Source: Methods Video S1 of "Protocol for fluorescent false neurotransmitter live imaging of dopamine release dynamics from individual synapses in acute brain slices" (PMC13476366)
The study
A methods paper on loading acute coronal brain slices from adult C57BL/6 mice with FFN200, imaging dopamine axons in the dorsal striatum by two-photon microscopy, and analysing the signal of single boutons.

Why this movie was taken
It is the example of a final recording after the z-drift correction routine. FFN200 is a fluorescent substrate of the vesicular transporter VMAT2; it is taken up into monoamine vesicles and can leave when they release their contents. Single channel, "fire" lookup table (dark purple low, yellow-white high). By the protocol: 45 time points 11 s apart (just over 8 min), each from a 5-plane z-stack with 0.5 µm steps, field about 22 x 22 µm, usually 20-50 µm deep. In stimulated recordings, electrical pulses (15 Hz, 100 µA, 160 s) start at frame 20; unstimulated controls are also recorded. The caption does not say which this is. No clock or scale bar is visible.

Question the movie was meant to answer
After drift correction, can individual puncta be followed through the recording, and how does the brightness of each behave over time?

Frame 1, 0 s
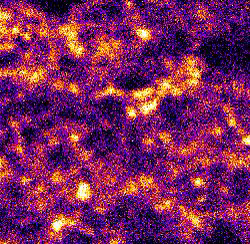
Dopamine axons from midbrain neurons branch densely through the dorsal striatum and carry strings of swellings, the boutons (varicosities), that hold vesicles. VMAT2 in the vesicle membrane uses the proton gradient to load dopamine, and here it also loads FFN200. Spikes bring calcium into a bouton; where vesicles fuse, dopamine and probe should leave together, so that bouton dims. The recording asks which boutons lose probe, and how fast. In earlier FFN200 work, many striatal dopamine boutons kept their dye during stimulation, so accumulating probe does not prove that a site can release.

At this first time point the vesicle clusters are loaded and at baseline; even in a stimulated recording, pulses would not begin until frame 20. FFN200 is concentrated in discrete puncta, roughly a micrometre across if the field is 22 µm wide, which fits single boutons. Some line up in short chains, probably varicosities along one axon, while the larger, merged patches may be several neighbouring boutons. The diffuse haze between them is probably out-of-focus axons plus unsequestered or nonspecifically bound probe. The dark gaps exclude dye and are probably dendrites, other processes or small vessels. Puncta differ in brightness, which could reflect vesicle number, loading or depth. One frame cannot show which of them release.

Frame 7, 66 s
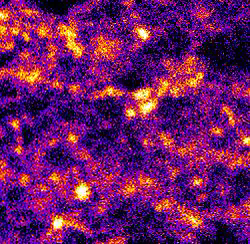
The boutons are holding their probe at rest. The brightest puncta, including the tight trio at the centre and the large isolated ones, stay in place without a sustained loss over these 66 s. That fits vesicles whose proton gradient keeps FFN200 inside and which rarely fuse. In a coronal slice most of these axons are cut off from their midbrain cell bodies, so pacemaker spikes should seldom reach them, although local cholinergic input can still trigger some release. Any pulses are still more than two minutes away.

The diffuse haze between boutons falls by about 15%, most of it within the first 30 s, so the puncta stand out better. Some loosely held probe may be bleaching or washing away, but the grain also changes then, so image processing could contribute. The pattern of boutons also changes in two abrupt steps, at 33 s and back at 66 s. A bouton at the right edge loses about a third of its signal between them and then regains it, while the rest of the field returns close to its first arrangement. Vesicles that had released could not refill within one 11 s step with so little probe outside, so the imaged depth probably jumped slightly, carrying tilted axons partly out of the stack and back.

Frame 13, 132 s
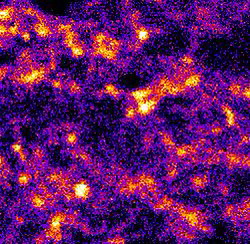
Most boutons still hold their FFN200, but the set that looks bright is slowly changing, even though any pulses would not start for more than another minute. The large isolated bouton near the lower left stays bright, while the one below it dims gradually as signal appears just beneath it. In a pair of small boutons linked by a thin process, probably one axon, the upper one fades within about 20 s and stays faint, while its neighbour brightens. A bouton at the right edge also fades, and a rod-shaped segment nearby brightens.

Release should cause losses without matching gains, so slight tissue movement in depth, carrying tilted axons through the thin imaged stack, is the likelier cause. Some of these changes last several frames, which argues against noise alone. Vesicles can move between neighbouring boutons in cultured neurons, so exchange within the pair is possible, as is spontaneous release from the faded bouton, but neither is shown. A baseline this uneven means a later dimming of any single bouton must exceed this drift to count as release.

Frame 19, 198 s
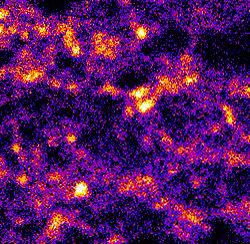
Most boutons are still holding their FFN200 before any pulses, and this interval gives the best evidence so far that the uneven baseline comes mainly from tissue movement, not release. The upper bouton of the linked pair, faint until 132 s, is back at 143 s, along with the thin axon joining it to its neighbour, and fades again at 176 s. A bouton at the right edge comes and goes at exactly the same two steps, and the one below the large isolated bouton sharpens, then blurs. The broad patch near the top and a bouton at upper left do the reverse, dimming and then recovering.

Separate boutons are unlikely to lose and regain probe in step, and exchange of vesicles within the pair would not explain the distant ones. A small tilt or jump in depth would, moving some varicosities into the imaged stack and others out. One bright bouton does not come back: the left member of the central trio has lost about a third of its signal since 66 s, with no pulses to drive it. Slow drift out of focus is likelier than spontaneous release, but this shows that a steady decline can occur without stimulation. The large isolated bouton and the other two of the trio persist, so they are the safer ones to follow once pulses could begin, in the next 10-25 s.

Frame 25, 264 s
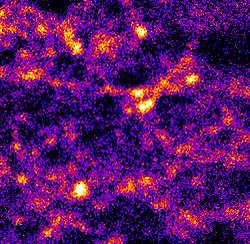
Several boutons lose FFN200 from about 231 s, just after pulses would have begun (209-220 s) if this is a stimulated recording, but the whole field changes at that same step, more than at any step so far. The rod-shaped axon segment near the right edge is bright until 220 s, fades over two or three frames, and a thin axon running in a different direction comes into view across its remnant. Release would not reveal a different axon, so a jump in depth is the likelier cause there. A small isolated bouton left of centre dims more gradually and is almost lost by 264 s, and the outer varicosity in the chain above it also weakens. Gradual loss is what repeated fusion of a few vesicles at a time would produce, so that bouton is the better candidate.

Across the field, boutons stand about a tenth less far above the haze around them than before 220 s, while the haze stops thinning and recovers by about a tenth. Probe leaving vesicles and spreading could do this, but so could tissue with more out-of-focus axons entering the stack. Some boutons gain: the one to the right of the central cluster becomes brighter and rounder, and a faint neighbour of the fading small bouton strengthens. The large isolated bouton and lower central one show no obvious loss. The timing would suit release, but movement at the same moment prevents assigning it.

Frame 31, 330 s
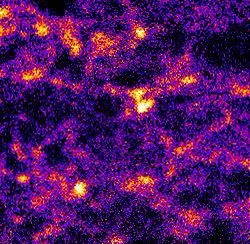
Most boutons keep much of their FFN200 across an interval that would fall entirely within the pulse train if this is a stimulated recording, so any release here is partial or confined to some sites. The lower central bouton stays bright. The large isolated bouton keeps a bright core, but its brightest area shrinks from about 0.8 to 0.5 µm² between 286 and 330 s, with the sharpest change at 330 s. That could be partial probe loss. Its core is near the top of the display range, so only its edges can show a small loss, and the same area had already shrunk before any pulses.

The bouton right of the central cluster, which had brightened earlier, now dims and flattens as the oblique axon segment beside it fades. Meanwhile a bouton at upper left and a segment at the right edge gain signal. Such opposite changes still fit a slight tilt or depth shift better than exocytosis. The rod-shaped segment stays faint, so lasting release there remains possible, though the crossing axon that replaced it points to a lasting focus shift.

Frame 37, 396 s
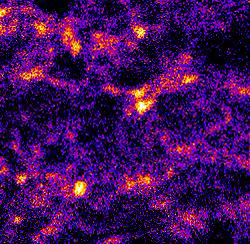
The brightest boutons keep most of their FFN200 through the end of the possible pulse train (about 369-380 s), so any release there has left many vesicles loaded. The large isolated bouton recovers part of its bright area at 341 s, so its dip at 330 s was partly transient, but it does not return to its size of 264 s. Its core looks weaker at 396 s; one frame is not enough to call that release.

Typical boutons do less well. Measured against the haze around them they changed little up to about 200 s, but by 297-374 s had lost roughly a quarter, and they hold near that level at 385-396 s. A loss spread over the pulse train and slowing as it ends is what repeated exocytosis would give, and bleaching alone should not wait for 200 s. The start and end of the loss cannot be fixed to within tens of seconds, however, and axons kept shifting in depth over the same period. The haze also thins over this interval, probably from bleaching, washout or drift, since release from boutons would not readily dim it. Movement still contributes: a small lower-left bouton sharpens at 396 s against the general fading.

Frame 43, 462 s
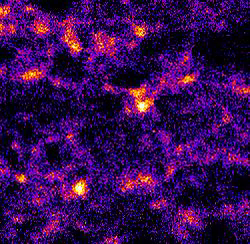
The boutons that stayed brightest through the possible pulse train still hold FFN200 more than a minute after it would have ended, so their vesicles probably keep the proton gradient that traps the probe. The large isolated bouton regains a stronger core by 418-429 s, so its weaker look at 396-407 s was brief, although its bright area continues to shrink slowly. The lower central bouton also keeps its bright core, but its upper neighbour fades steadily across the interval, and the bouton near the top loses nearly a fifth of its signal above the haze.

The small lower-left bouton that sharpened at 396 s fades again within a few frames, which fits a brief focus change. The haze and some weak axon segments right of and below the centre thin further, while the bouton pair below the centre persists. Measured against that haze, the typical bouton now holds roughly level. Losses this late in single boutons favour bleaching, washout or slow drift over evoked release. Recycled vesicles would find little probe outside to reload, so the lack of recovery in boutons that faded earlier cannot rule out release there.

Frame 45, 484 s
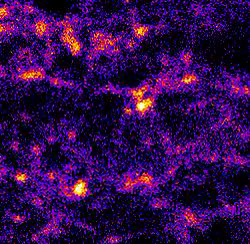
The most strongly loaded boutons keep their FFN200 to the end of the recording, more than 100 s after any pulses would have stopped. The large isolated bouton and the lower central one still have bright cores at 484 s, so many of their vesicles evidently remain filled. The large one is not unchanged: its brightest area has roughly halved since the start, from about 1 to 0.45 µm², at a slow pace that began before any pulses, which fits bleaching or drift better than evoked release. Near-saturated cores could still hide a small loss.

Over these last two steps the change is slight: the oblique segment right of and above the bouton pair thins a little more. So late a decline again suggests bleaching, washout or residual depth drift.

Individual bright boutons can therefore be followed throughout, but many weak ones cannot. Boutons differ widely: of 68 measured against their local haze, about a third end within 10% of their pre-220 s level or above it, and a quarter have lost half or more. In earlier striatal work only 20-30% of dopamine varicosities released (PMC9937654), so uneven loss is expected of release, but uneven focus gives it too. No single bouton's loss can be assigned to exocytosis without knowing whether the slice was stimulated and comparing it with unstimulated controls.

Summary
Dopamine boutons in the striatum store transmitter in acidified vesicles. VMAT2 loads FFN200 into the same vesicles, so a bouton that releases should dim. At 0 s, probe filled many puncta, some in chains along probable axons. Before any pulses could begin (209-220 s), the haze thinned by about a third, and the set of bright boutons changed in abrupt, field-wide steps. Some boutons left and returned together, at 33 and 66 s and again at 143 and 176 s, which fits jumps in imaged depth. A few, such as the left of the central trio and an isolated one at lower right, declined steadily. The largest step came at 231 s: a rod-shaped axon segment faded as a differently oriented axon appeared, and a small bouton left of centre dimmed over several frames. Measured against local haze, typical boutons held nearly steady to about 200 s, lost roughly a quarter by 297-374 s, then levelled off. That matches a possible pulse train (to about 369-380 s), but movement over the same period means release is possible, not shown. The large isolated and lower central boutons kept bright cores to 484 s, so many of their vesicles probably stayed filled.

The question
The movie answers this partly. Strongly loaded boutons can be followed: the large isolated bouton, the lower central one and the one near the top are recognisable at 0, 132, 264, 396 and 484 s. The lower central one is the steadiest. The large one keeps its core while its brightest area roughly halves, and the top one dims modestly, mostly late. Many weak boutons cannot be followed: of about 97 puncta detected in the first minute, fewer than half have a counterpart in the same place at the end. Drift correction holds sideways position well (a slow creep of about 0.35 µm in all) but leaves depth jumps that switch boutons on and off. The frames do not reveal whether the slice was stimulated, and separating release from bleaching and focus needs unstimulated controls.

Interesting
1. The loss of bouton signal above the haze falls mainly between about 200 and 374 s, close to the window in which pulses would run. Release from some boutons would explain it, but a depth change at 231 s and slowing drift later could too. The exact start and end are uncertain. Low to medium confidence. Test with the same analysis in unstimulated slices, and in calcium-free solution.

2. A small bouton near the lower-left corner barely shows above the haze at 0 s, is visible by 132 s, is strongest at about 300 s and again briefly at 396 s, and is still present at 484 s, against the general fading. It could have received vesicles from along its axon, though movement into focus is likelier. Low confidence. Test by photoactivating tagged vesicles in neighbouring boutons alongside an axon marker.

3. The central boutons line one side of a dye-free oval, about 2 by 1 µm, that persists throughout. It is narrow for a capillary, whose lumen is usually 2-5 µm (PMC10503221), so a dendrite or other process is likelier, perhaps a preferred target for dopamine. The arrangement is clear, but its meaning is a guess. Test by labelling spiny neurons and vessels and comparing bouton distances with randomised positions.

